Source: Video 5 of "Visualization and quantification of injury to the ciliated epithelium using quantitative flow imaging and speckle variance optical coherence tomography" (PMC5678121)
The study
The authors use optical coherence tomography (OCT) to study injury to ciliated surfaces, in the skin of Xenopus tropicalis embryos and in mouse trachea kept outside the body. Injury is either focal (a scalpel) or diffuse (a calcium chloride shock, used to remove cilia).

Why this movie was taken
It is the "before" recording of the diffuse-injury experiment, taken before any calcium chloride was applied. An embryo of about stage 36-40, anaesthetised with benzocaine, lies in dilute Ringer solution containing 10 µm polystyrene beads as flow tracers. The view is a single cross-section in greyscale; brightness is the OCT signal (1325 nm light), with no fluorescent label. The embryo is the large textured body and the beads are small bright spots in the fluid. Individual cilia cannot be resolved. 100 frames; the frame interval is not stated. Scale bar 0.5 mm.

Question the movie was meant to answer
How, if at all, do the beads move in the fluid around the embryo before treatment, and does this differ with position along its surface?

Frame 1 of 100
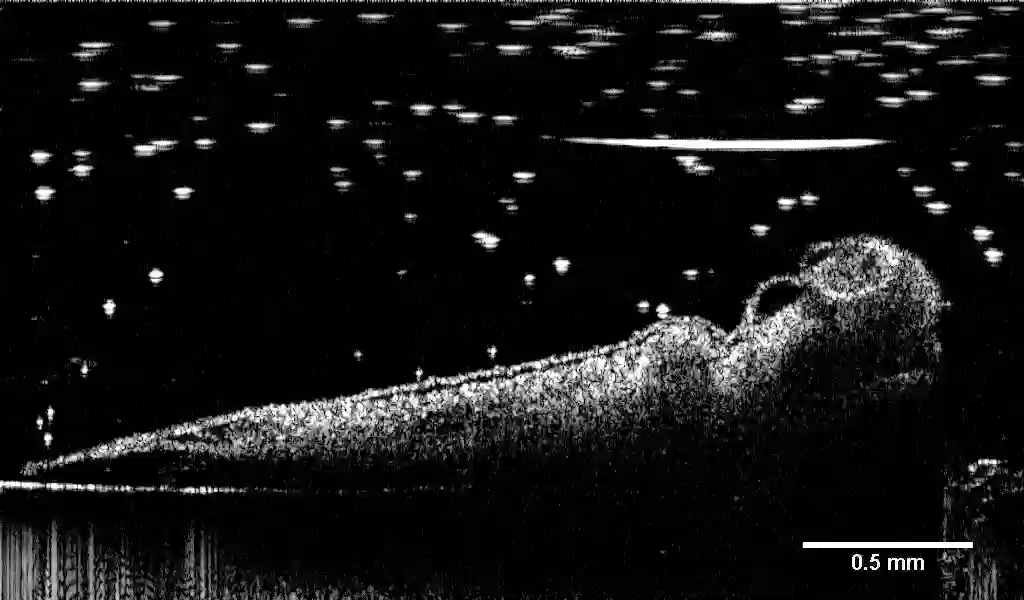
The embryo's skin works as a fluid pump. In Xenopus embryos of this age, multiciliated cells are scattered among mucus-secreting goblet cells, ionocytes and small secretory cells. Each carries a hundred or more motile cilia, and the cells share a planar polarity, so their strokes add up to a surface current that generally runs from head to tail and clears particles and microbes. Benzocaine blocks nerve and muscle excitability, so the body should lie still while the dynein-driven cilia can keep beating. The beads therefore report ciliary work indirectly, and this recording sets the baseline that calcium-shock deciliation will be compared with.

The embryo here appears intact, with a continuous epithelial outline from the blunt head, past a bulge of the trunk, to the thin tapering tail. The rounded structure in the head is probably the eye, and the thin-walled, signal-poor space beside it is a fluid-filled cavity, perhaps the otic vesicle or pericardial space. Beads are suspended throughout the fluid, a few of them close to the trunk and tail skin, where they could sample any ciliary current. One frame cannot show whether cilia are beating or which way fluid moves; bead displacement along head, trunk and tail will test that.

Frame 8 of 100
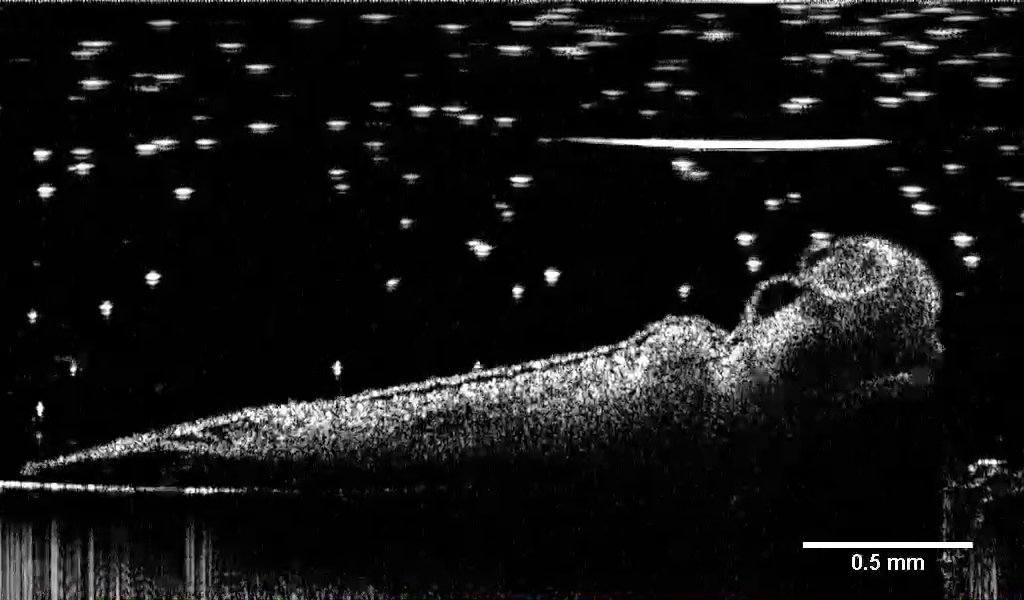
The embryo's skin is driving a head-to-tail current while the anaesthetised body stays still, so neither swimming nor muscle twitching explains the motion. Beads ahead of the snout move back toward the head by about 60 µm over these seven frames, and beads close above the trunk and near the tail tip slide tailward by roughly 30–60 µm. High in the fluid, most beads barely shift. Bulk drift or settling would carry near and far beads similarly, so this gradient points to a source at the epithelium, most likely the aligned strokes of multiciliated cells.

Several beads above the trunk also approach the skin as they move tailward, which suggests that fluid is drawn in to replace what the cilia sweep away. Around the eye, cavity and bulge, beads appear and vanish between frames, probably because flow over this curved surface carries them across the imaging plane. Speeds there could therefore be underestimated, and it is too early to rank the regions.

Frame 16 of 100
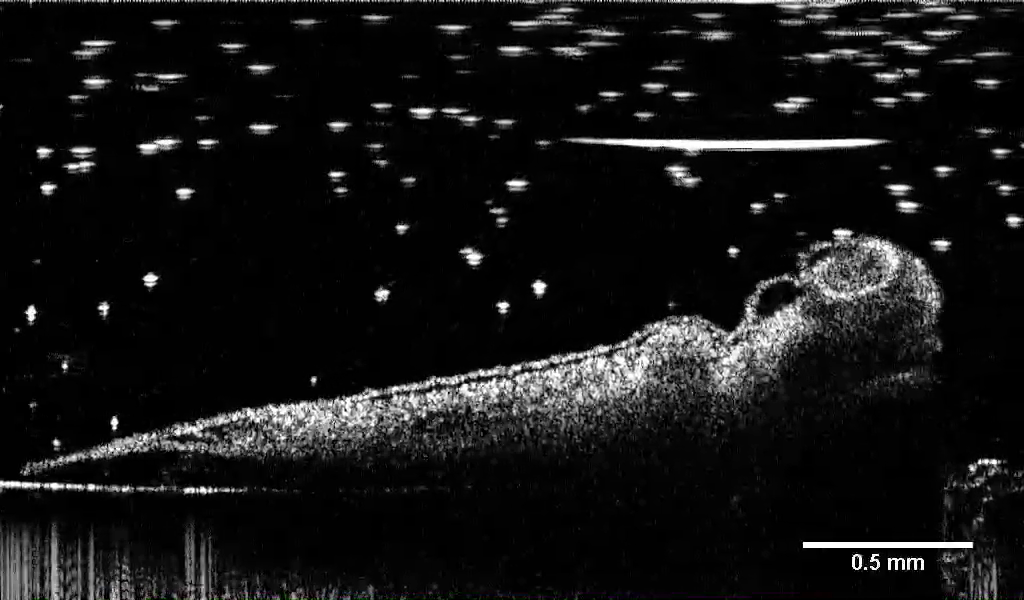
The ciliated skin keeps pumping while the body stays still, and the current now looks like a loop rather than a thin surface stream. Beads ahead of the head move toward it by about 60 µm, and others pass tailward just above the eye at roughly 7-15 µm per frame. Over the trunk, beads about 0.2 mm off the skin move diagonally tailward and toward it by 50-60 µm; one nearer the surface covers about 75 µm. This strengthens the idea that cilia draw replacement fluid down as they sweep. Above the tail at similar height, a bead moves only about 30 µm. Close to the tail skin the picture differs: a bead about 45 µm off it slides about 60 µm in six frames, matching the trunk's pace, and one nearer the tip covers about 50 µm in eight. The tail skin therefore drives flow too, and the slow bead above it more likely reflects spreading flow than an absence of working cilia.

High above the tail, several beads creep headward by about 3-9 µm. This is probably return flow in a closed dish, though weak convection could also contribute. Beads at the snout appear and vanish within a few frames, so flow there probably crosses the imaging plane and its speed remains uncertain.

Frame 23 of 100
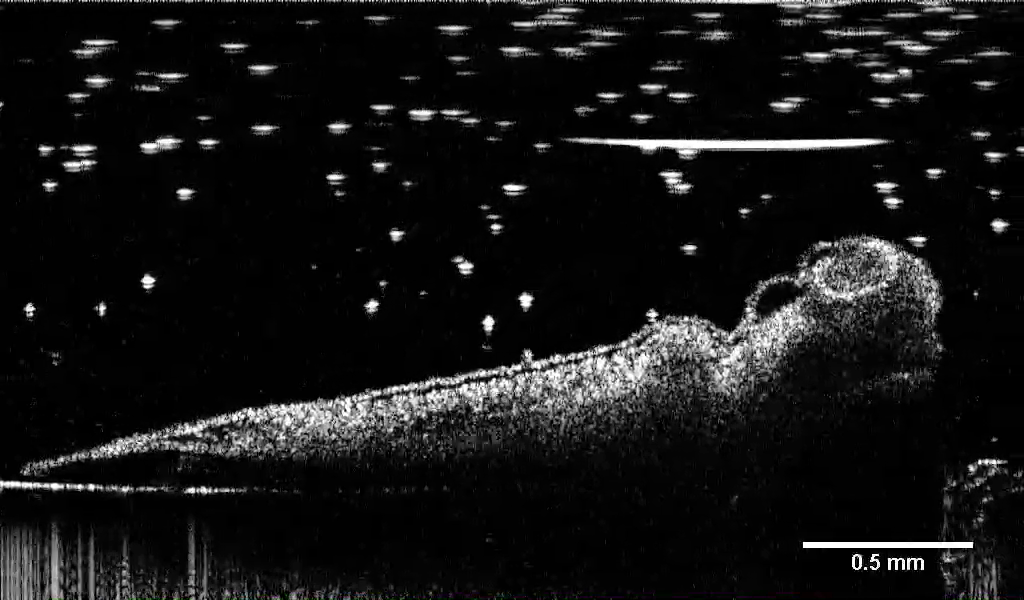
The skin's cilia are still pumping, and the circulation now shows an inflow side and an outflow side. Above the trunk, beads 0.2-0.3 mm off the skin travel about 50-70 µm tailward and downward, while one near 0.45 mm moves only about 25 µm. Beads beyond the head still flow back over it by about 40-70 µm, and one beside the trunk bulge slides tailward at roughly 9 µm per frame. From frame 20 to 21 moving beads in every region step about twice as far as usual, without changing direction; an unevenly timed frame explains this more simply than a burst of beating.

Over the tail, beads at about 0.45 mm move only about 10 µm, and several near and above its tip rise by about 10 µm. Settling would lower beads everywhere, so fluid is probably drawn down over the trunk, swept tailward, then deflected up into the slow headward return. The dish floor close beneath the tail may help turn it. Weaker flow high over the tail could therefore reflect this turning rather than fewer or slower cilia, since a bead about 50 µm off the tail skin still slides about 40 µm. Beads behind the eye fade with little in-plane travel, consistent with out-of-plane flow there.

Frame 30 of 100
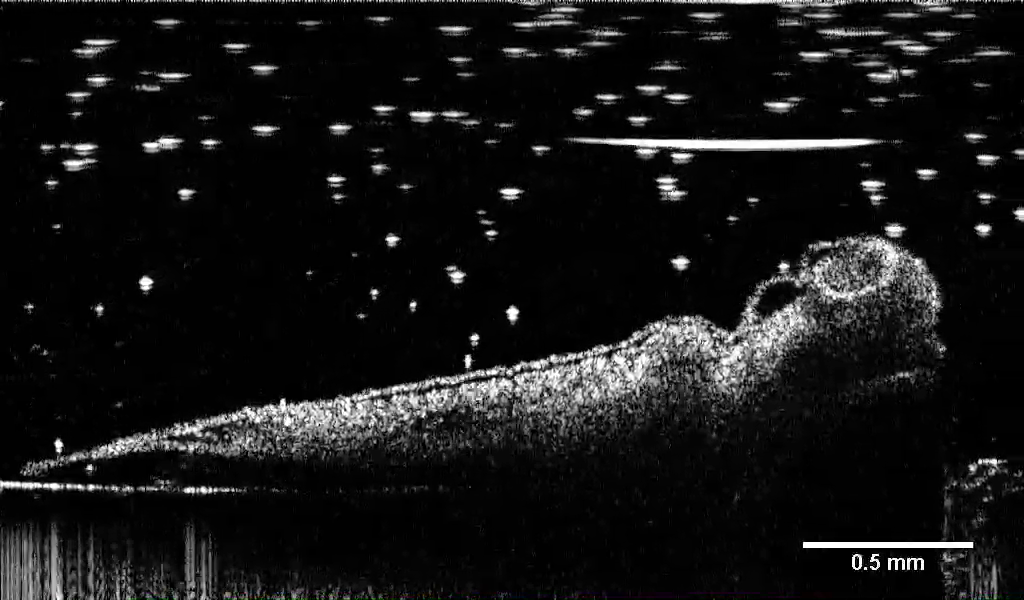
The ciliated skin keeps a steady current that follows the embryo's contour, and beads close to the skin allow a trunk-tail comparison. Within about 60 µm of the mid-trunk skin, a bead moves tailward and toward the skin at about 9 µm per frame; about 35 µm off the skin near the tail tip, another slides tailward at about 6 µm per frame, its steps shortening as it nears the tip. Cilia-driven flow therefore reaches the tail but is probably slower at its very end, whether from fewer or less effective multiciliated cells, drag from the nearby floor or motion across the plane.

At the head, one bead climbs over the front of the eye by about 75 µm, while beads behind it descend tailward. A bead at the snout slows and disappears, perhaps where flow divides around the head. Another fades almost in place in the groove behind the eye, so sheltered or out-of-plane flow is possible. Beads higher above the tail tip again rise by about 7-9 µm, much as in the previous interval, so the upward turn of the current there persists.

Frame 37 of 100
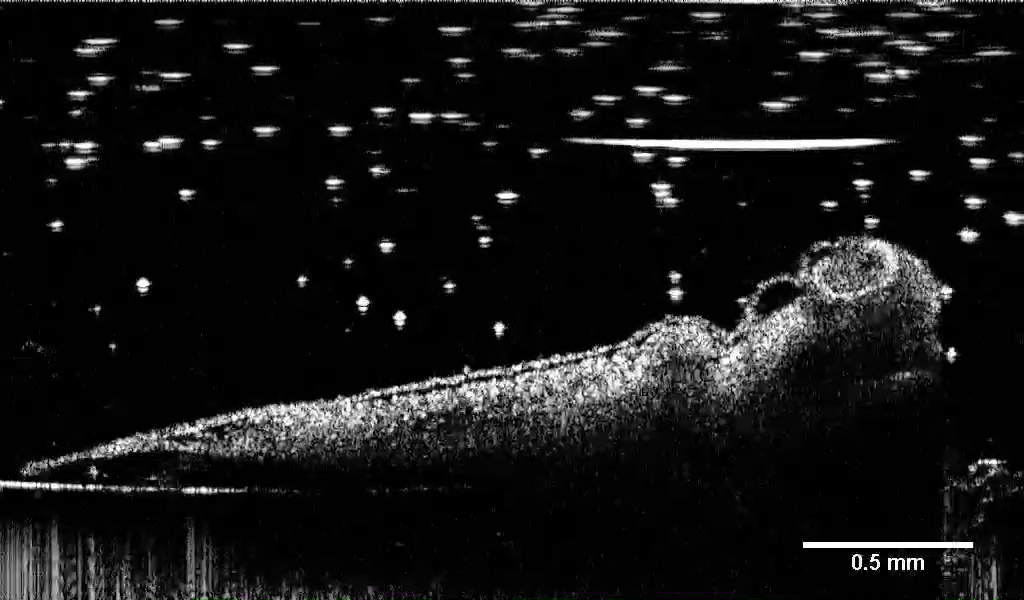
The ciliated skin keeps drawing fluid down and sweeping it tailward at an unchanged pace, with the body still. Above the mid-trunk, one bead about 0.15 mm off the skin travels about 60 µm tailward and downward, and another at about 0.23 mm travels about 50 µm. At about 0.43 mm a bead there moves about 25 µm, whereas one equally high over the tail moves only about 10 µm. The trunk–tail difference thus persists well away from the floor, so local floor drag alone is unlikely to explain it; spreading flow or weaker ciliary drive near the tail remain possible.

Over the trunk bulge, a bead sinks about 40 µm but moves only about 20 µm tailward, suggesting inflow in the lee of the head. Another climbs about 65 µm back over the eye, while beads beside the cavity still come and go, supporting cross-plane flow. Beads that reach the mid-trunk skin merge with its signal, so capture in mucus cannot be distinguished from onward transport.

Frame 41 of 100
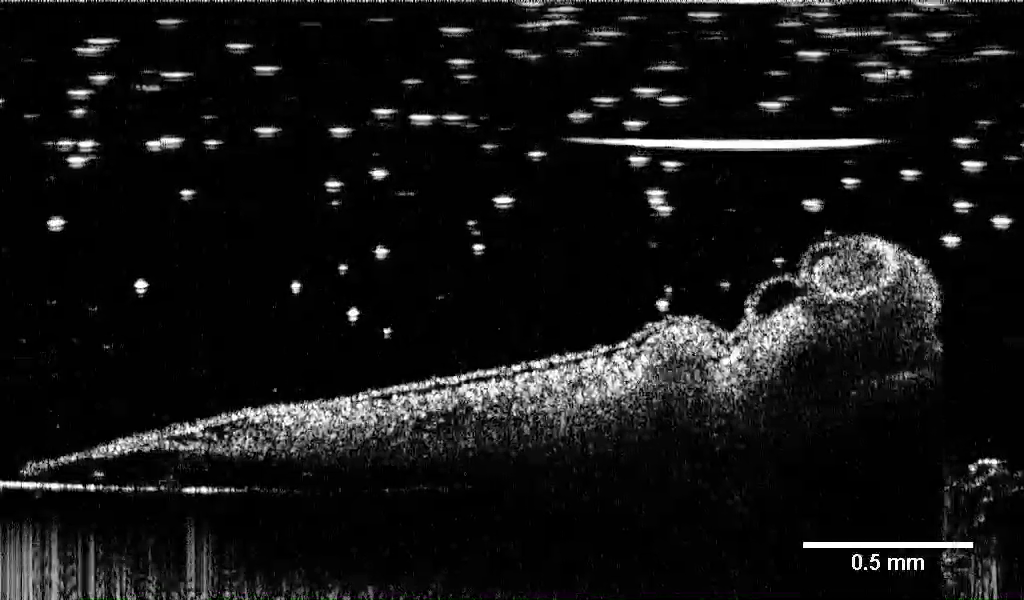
The ciliated skin keeps the same flow pattern, but its apparent speed is uneven. From frame 40 to 41, beads ahead of the snout, above the eye and over the mid-trunk all step about four times farther than in the neighbouring steps, without changing direction; a smaller, twofold step came at frames 20-21. At this scale viscosity dominates, so a sudden rise in ciliary drive would also quicken the whole flow almost at once, but cilia would have to speed up everywhere by the same factor for a single frame and then recover. Unevenly spaced frames are the simpler explanation, so my earlier per-frame speeds should be read as averages.

Regional comparisons within one interval still hold. Beads above the eye and snout travel roughly 35-55 µm tailward, one over the mid-trunk about 45 µm tailward and downward, and one above the tail only about 7 µm. Small bright bumps on the trunk and tail skin, probably beads, appear and vanish within a few frames, which argues against lasting mucus capture but fits onward or cross-plane transport.

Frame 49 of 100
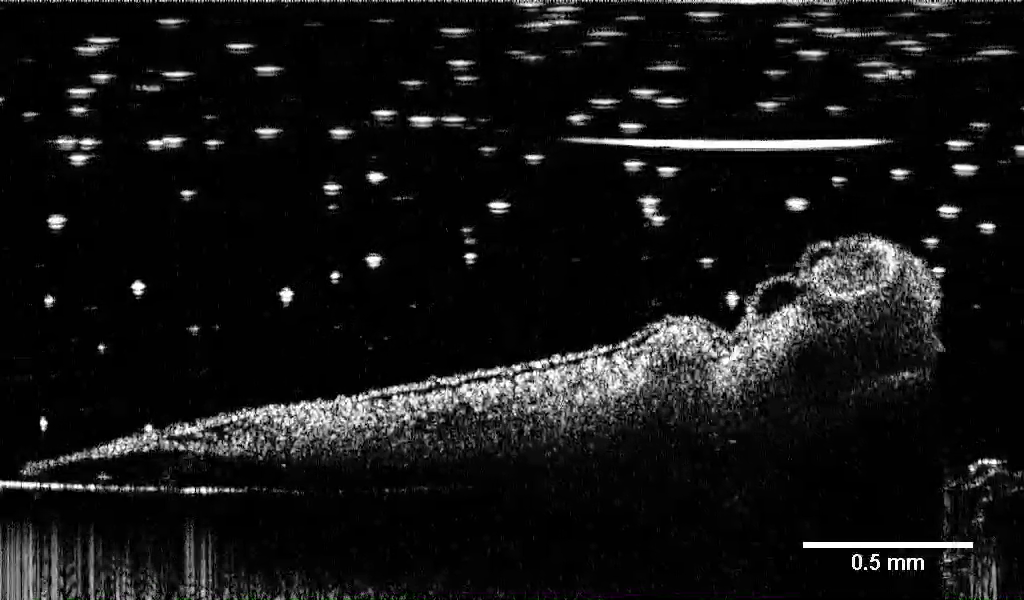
The ciliated skin keeps pumping in the same direction with the body still, and this interval shows that the current probably crosses the imaging plane over the trunk as well as around the head. Two beads above the mid-trunk dim and vanish while still roughly 0.2 mm from the skin, so they were neither caught in mucus nor lost in the skin's signal. In-plane trunk speeds are therefore probably minimum values. In the groove behind the eye, beads brighten and fade with little in-plane travel while others replace them, consistent with steady sideways flow.

Beads ahead of the snout and above the eye move about 45-55 µm tailward. About 0.4 mm off the skin, trunk beads cover about 35 µm, while one over the tail covers about 10 µm. Nearer the skin the gap is smaller: a bead that brightens about 0.1 mm above the tail tip moves about 45 µm tailward over the interval, rising slightly, against about 60 µm for one roughly 0.15 mm above the trunk. The tail skin thus still drives flow close to itself, and the regional difference is greatest far from it.

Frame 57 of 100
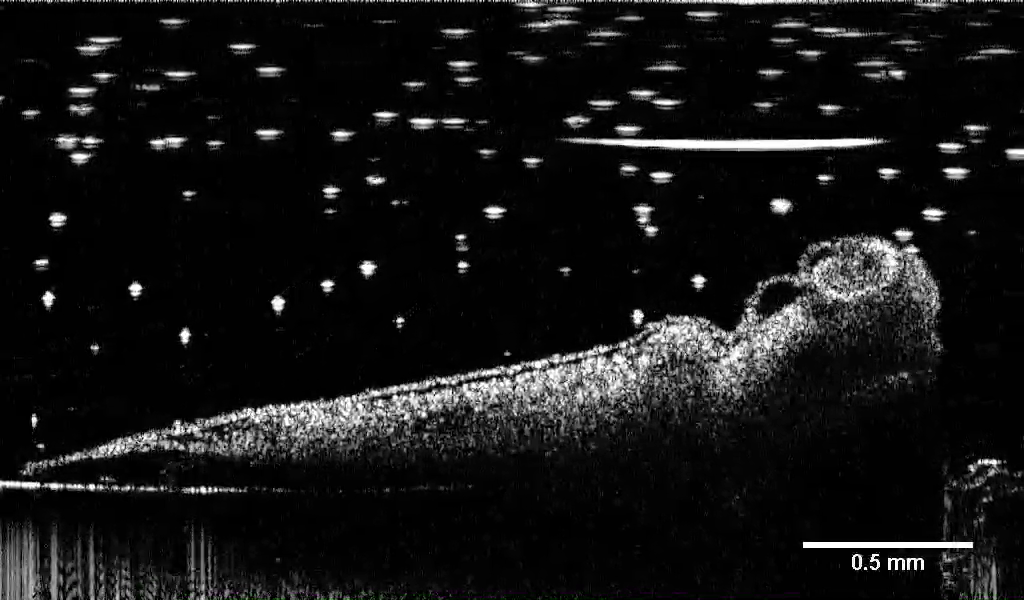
The ciliated skin itself is now shown most directly to be the engine, because flow gets faster toward the epithelium at both the head and the tail. Over the front of the head, a bead hugging the skin ahead of the eye climbs back about 100 µm, one roughly 40-60 µm off the skin covers about 93 µm, and two more than 0.1 mm away cover only about 45-50 µm. On the tail, a bead touching the skin slides nearly 50 µm in just three frames before fading, while one about 0.1 mm above the tip needs all eight frames to move about 30 µm. An external current passing a passive body would slow toward the skin, so the surface must be moving the fluid, most likely through aligned multiciliated cells.

Behind the eye, a bead drops about 55 µm but moves only about 25 µm tailward, again suggesting inflow in the lee of the head. Groove beads fade, and another brightens over the trunk bulge, consistent with cross-plane flow. About 0.2 mm off the mid-trunk, one bead travels about 60 µm tailward and down. At roughly 0.4 mm, trunk beads cover about 30 µm and a tail bead about 10 µm, so the regional difference persists at that height.

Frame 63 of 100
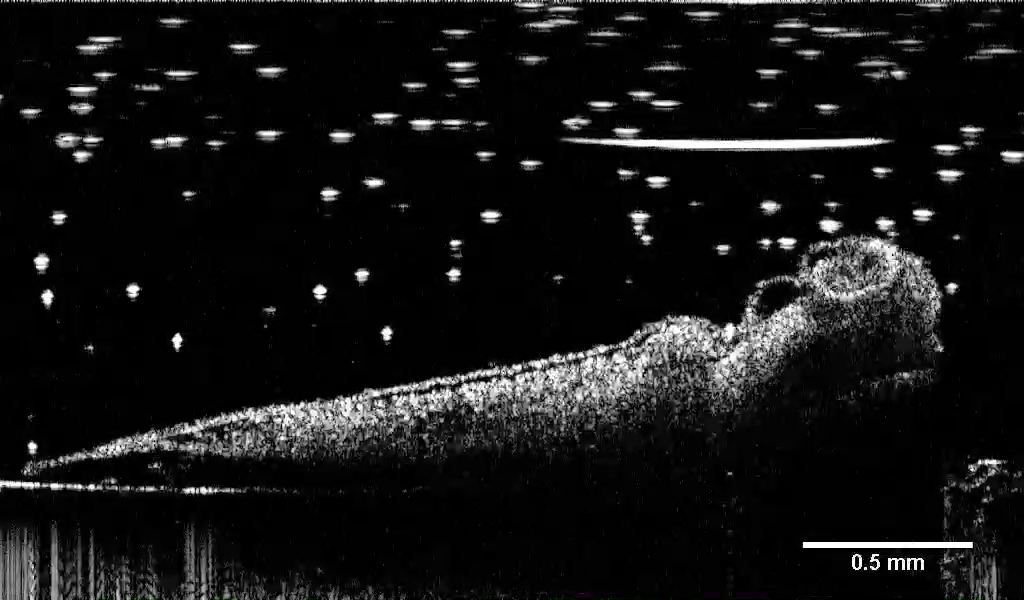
The ciliated skin keeps pumping while the body stays still, and the clearest new evidence is a group of beads carried into the imaging plane behind and above the eye. One brightens just above the eye and another above the cavity, each then moving about 40-50 µm tailward. Meanwhile a skin-hugging bead ahead of the eye dims as it climbs, and others flash briefly along the cavity wall and in the groove. The current therefore probably has a strong sideways component here, perhaps because fluid wraps around the rounded head as aligned cilia sweep it back.

Ahead of the eye, the skin-hugging bead moves about 75 µm and one roughly 40 µm off the skin about 55 µm, against about 27 µm for one more than 0.1 mm away, again supporting a surface source. About 0.2 mm above the mid-trunk, one bead travels about 50 µm tailward and down; at about 0.25 mm near the tail, another moves about 30 µm. Over the trunk, a bead coming down to the skin travels about 40 µm in five frames before disappearing. It keeps the pace of the bead above it to the end, so neither mucus nor skin contact visibly slows it.

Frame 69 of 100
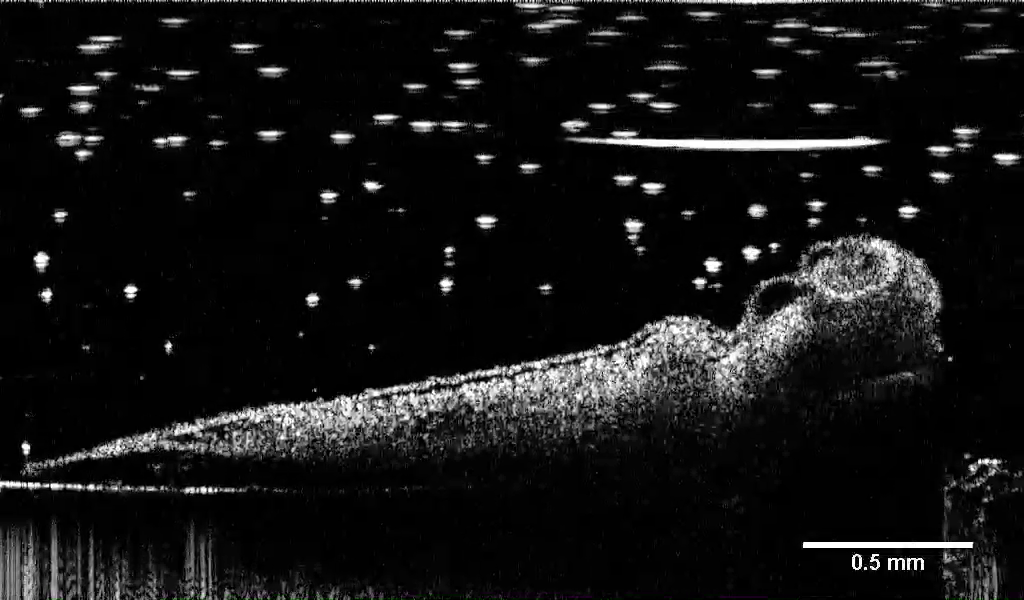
The ciliated skin keeps pumping with the body still, and beads behind the eye now trace how its current bends toward the trunk. Behind the eye, above the cavity, a bead moves about 40 µm tailward but drops only about 12 µm; the next one back moves about 50 µm and drops nearly 30 µm; the farthest back, above the groove, moves about 35 µm and drops 50 µm. Fluid swept over the head thus turns down behind it, probably replacing what trunk cilia carry away. A second bead brightens below this last one and another fades in the groove, again suggesting cross-plane flow. From frame 65 to 66 moving beads in every region step about twice as far as usual, so frame spacing rather than ciliary drive probably changed.

Near the tail tip, a bead about 50 µm off the skin stays visible throughout yet moves only about 20 µm, whereas one close above the eye covers about 65 µm. Its persistence makes out-of-plane motion a less likely reason for slow flow at the tip, though weaker ciliary drive and floor drag remain unseparated. About 0.15 mm off the mid-trunk, inflow continues, with a bead moving about 65 µm tailward and down.

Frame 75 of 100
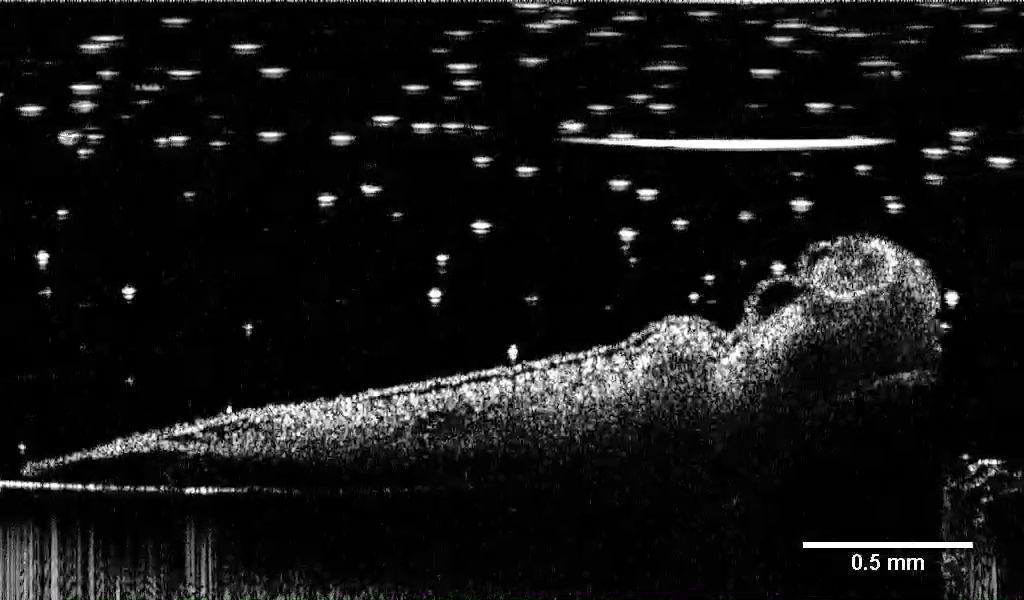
The ciliated skin keeps pumping while the body stays still, and beads next to the skin of the trunk and front of the tail now show its drive directly. About 30 µm off the rear trunk, a bead slides about 70 µm tailward in five frames, and another on the skin at the front of the tail covers about 50 µm in three. A bead arriving over the mid-trunk moves about 50 µm tailward and down in four frames. Beads 0.2-0.3 mm above the trunk cover about 45-50 µm over the whole interval. Fluid beside the epithelium is therefore the fastest, and none of these beads is visibly slowed by mucus. The step from frame 72 to 73 is about twice the usual size for moving beads in every region, again probably uneven frame spacing.

The bead near the tail tip moves only about 12 µm, so the slowdown is confined mainly to the tail's end. At the snout, two beads brighten in turn with little in-plane travel, probably because fluid parts around the rounded head. Behind the eye, two beads sink about 45 µm but move only 15-20 µm tailward, supporting replacement inflow. Over the rear trunk, a bead roughly 0.3 mm off the skin vanishes within a few frames, so in-plane speeds there are probably minimum values.

